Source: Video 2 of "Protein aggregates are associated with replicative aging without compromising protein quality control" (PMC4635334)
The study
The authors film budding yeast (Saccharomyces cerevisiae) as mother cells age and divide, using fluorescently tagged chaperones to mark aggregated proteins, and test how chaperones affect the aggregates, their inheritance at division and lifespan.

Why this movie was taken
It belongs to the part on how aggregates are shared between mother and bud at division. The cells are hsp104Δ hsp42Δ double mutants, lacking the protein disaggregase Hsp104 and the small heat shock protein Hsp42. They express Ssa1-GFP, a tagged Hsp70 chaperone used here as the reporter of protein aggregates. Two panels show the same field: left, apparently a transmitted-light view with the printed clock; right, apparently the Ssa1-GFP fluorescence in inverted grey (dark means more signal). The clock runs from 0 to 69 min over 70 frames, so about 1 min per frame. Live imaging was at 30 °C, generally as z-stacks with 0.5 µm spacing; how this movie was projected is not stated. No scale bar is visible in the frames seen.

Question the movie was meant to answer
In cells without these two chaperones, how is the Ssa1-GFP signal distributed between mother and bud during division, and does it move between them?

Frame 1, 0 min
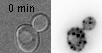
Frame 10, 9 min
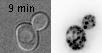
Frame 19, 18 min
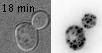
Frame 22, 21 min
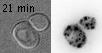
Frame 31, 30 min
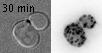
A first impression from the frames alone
Without Hsp104, Ssa1-GFP foci build up and then become sparse again in the same cells. Frames: mother and first bud both gain strong foci between frames 1 and 10. The mother stays crowded through about frame 63. By frames 68-70 she has fewer strong foci on a more even grey cytoplasm. Knowledge: Hsp104 is the main yeast disaggregase, and clearance is expected to be slow without it. Inference: Ssa1-GFP may leave foci for the soluble pool by an Hsp104-independent route (Hsp110/Hsp70/J-protein activity, proteasome, or dissolution of dynamic condensates). Alternatively, the rise is a transient response to mounting or light to which the cells then adapt. Focus drift and bleaching are the main competing explanations for the late sparseness.

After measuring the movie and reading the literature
Chaperone spots fill a daughter, then thin out
In one yeast family lacking two aggregate-handling chaperones, bright Hsp70 spots filled the daughter and later thinned out (1 of 1 daughter), while the mother started crowded and thinned mainly in the last minutes; whether aggregates dissolved was not tested.

The claim is that, without Hsp104, Ssa1-GFP (Hsp70) foci build up and become sparse again in the same cells. One movie of one mother and one first daughter was available. The test that matters most, unclipped z-stacks of many cells with a second aggregate marker, cannot be run.

The first half holds for one of two cells. The daughter gains focal signal over the first ten minutes; a fixed-disc repeat, needed because her first mask was wrong, gives focal fraction 0.187 to 0.269. Her diffuse signal rises as well, and a focus sits at the neck, so arrival from the mother is a simple reading. The mother does not start low. Her frames 1-4 match her later median (0.217 against 0.219); she has only a brief bump.

The second half holds better. The daughter falls from 0.283 to 0.174 and from 9.9 to 4.5 strong foci, below every earlier window. The mother eases after frame 58 and drops clearly only in frames 68-70 (10.3 foci), again below every earlier window tested. Many spots dim and do not disappear: the daughter's low-threshold count falls only 11.1 to 8.2.

Bleaching alone fails, because scaling leaves focal fraction unchanged and summed signal drops only about 7%. Clipping fails too, because equal capping keeps both declines. Lateral blur is disfavoured in the mother, where it would smooth the texture more than observed. In the daughter a blur of frames 36-44 comes fairly close to the late state. Foci leaving the imaged planes remain possible, and whole-panel DIC sharpness does fall, although the cell rims stay bright.

The mechanism is untested. The diffuse level falls in both cells, so the movie does not show Ssa1 entering a soluble pool. The new bud gains signal as the mother loses it, so export and dilution contribute, and the daughter's foci may merge. Ssa1 leaving a focus is not proof that an aggregate dissolved.

The paper uses the movie for inheritance. Figure 8A shows an 11-minute plateau, Figure 7E a single time point; the response images and Figure 6 concern other experiments. The nearest paper found Ssa1-GFP foci clearing only with Hsp104, as did work on heat-induced foci. What remains is a late loss of focal Ssa1-GFP in two cells of one family, cause unknown: a weak lead.

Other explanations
1. Bleaching or gain alone (about 5%). For: mean falls. Against: focal fraction and CV fall; D1 total is flat and the bud gains while the mother loses over frames 61-70.

2. Focus or z-range (about 40% as main cause of the mother's last drop, about 25% for D1). For: in D1, a 0.6-0.7 px blur of frames 36-44 comes close to the late state (focal fraction 0.190-0.174 vs 0.174; autocorrelation 0.724-0.746 vs 0.703). In the mother a 0.6-0.7 px blur matches counts (12.4-8.5 vs 10.3). Against: starting from D1 frames 25-32, the needed 0.9 px gives autocorrelation 0.793 and 2.3 foci against 0.703 and 4.5 observed; in the mother blur gives 0.755-0.782 against 0.662, and 3.1-1.5 high-threshold foci against 8.0; blur raises the diffuse level, which fell. DIC rims stay bright. Loss out of the z-range would evade these tests.

3. Export and dilution by growth (about 30% as main contributor in the mother). For: bud gain; the authors saw foci enter buds in 53 of 61 mitoses. Against: the bud gains about 3 strong foci, the mother loses about 10; dilution alone should not cut focal fraction.

4. Coalescence (about 25% in D1). For: one dominant D1 spot in frames 60 and 65-67. Against: focal fraction falls, even capped, though capping and clipping hide a bright merged spot.

5. Release of Ssa1 from foci or aggregate dissolution without Hsp104 (release about 20%, dissolution about 10%). For: focal fraction falls with summed signal -7%. Against: diffuse level falls; published Hsp104 requirement.

6. D1's early rise as stress from mounting or light (about 25%) rather than import from the mother (about 45%). Against stress: the mother, equally treated, shows only a brief bump. Not tested.

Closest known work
Nearest opened: PMC10454418 (passages). Same: Ssa1-GFP forms foci under mild stress and they are reversible. Differs: large single deposits after carbon-source or heat stress; clearance within 1 h was HSP104-dependent, which argues against Hsp104-free clearance. Left as new: a fall in the Ssa1-GFP focal fraction in hsp104Δ hsp42Δ cells without applied heat shock, n = 2 cells of one family, cause unknown.

PMC10342647 (opened, passages): heat-induced reporter foci clear in about 1 h and require Hsp104. Same direction of expectation as above; differs in heat shock and reporters.

PMC4635334 (source, opened): heat-shock Q-bodies are transient with Hsp104 present; introducing Hsp104 and Hsp42 clears speckles within 5 min, Hsp104 alone slowly and incompletely.

PMC7568574 (opened, passages; abstract): Hsp104/Ssa1-GFP foci on glucose starvation, dissolving within minutes on refeeding; Hsp104 ATPase implicated.

PMC5376668 (opened, passages): blue light gives Msn2 pulses after about 20 min lag; the passages returned for my search words did not describe Hsp70 or Hsp104 foci.

PMC7822560 (opened): names Hsp104-independent disaggregation as a future topic. PMC5440654 (opened; abstract and opening only useful): Hsp110 needed for Hsp104-dependent disaggregation. PMC3194798 (abstract only): Hsp110/Hsp70/Hsp40 disaggregate without Hsp104 in mammalian cytosol.

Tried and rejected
Early rise in the mother: rejected as a lasting change after comparison with all later windows. D1 mask at frames 1-3: wrong, replaced by a fixed disc. Unseeded segmentation: discarded. Spot-width fit in the crowded mother: poorly constrained, not used. Fluorescent edge width 2.5 to 3.05 px: coarse; its late increase, if real, would favour defocus. Bleaching simulation: rejected as sole cause. Blur controls matched to the same cell: disfavoured in the mother, partly open in D1. Frame-wise p-values: not relied on because frames are autocorrelated. New-bud focal fraction falls 0.287 to 0.176, but its size changes too much to interpret. x1.2 rescaling does not restore the earlier pattern.

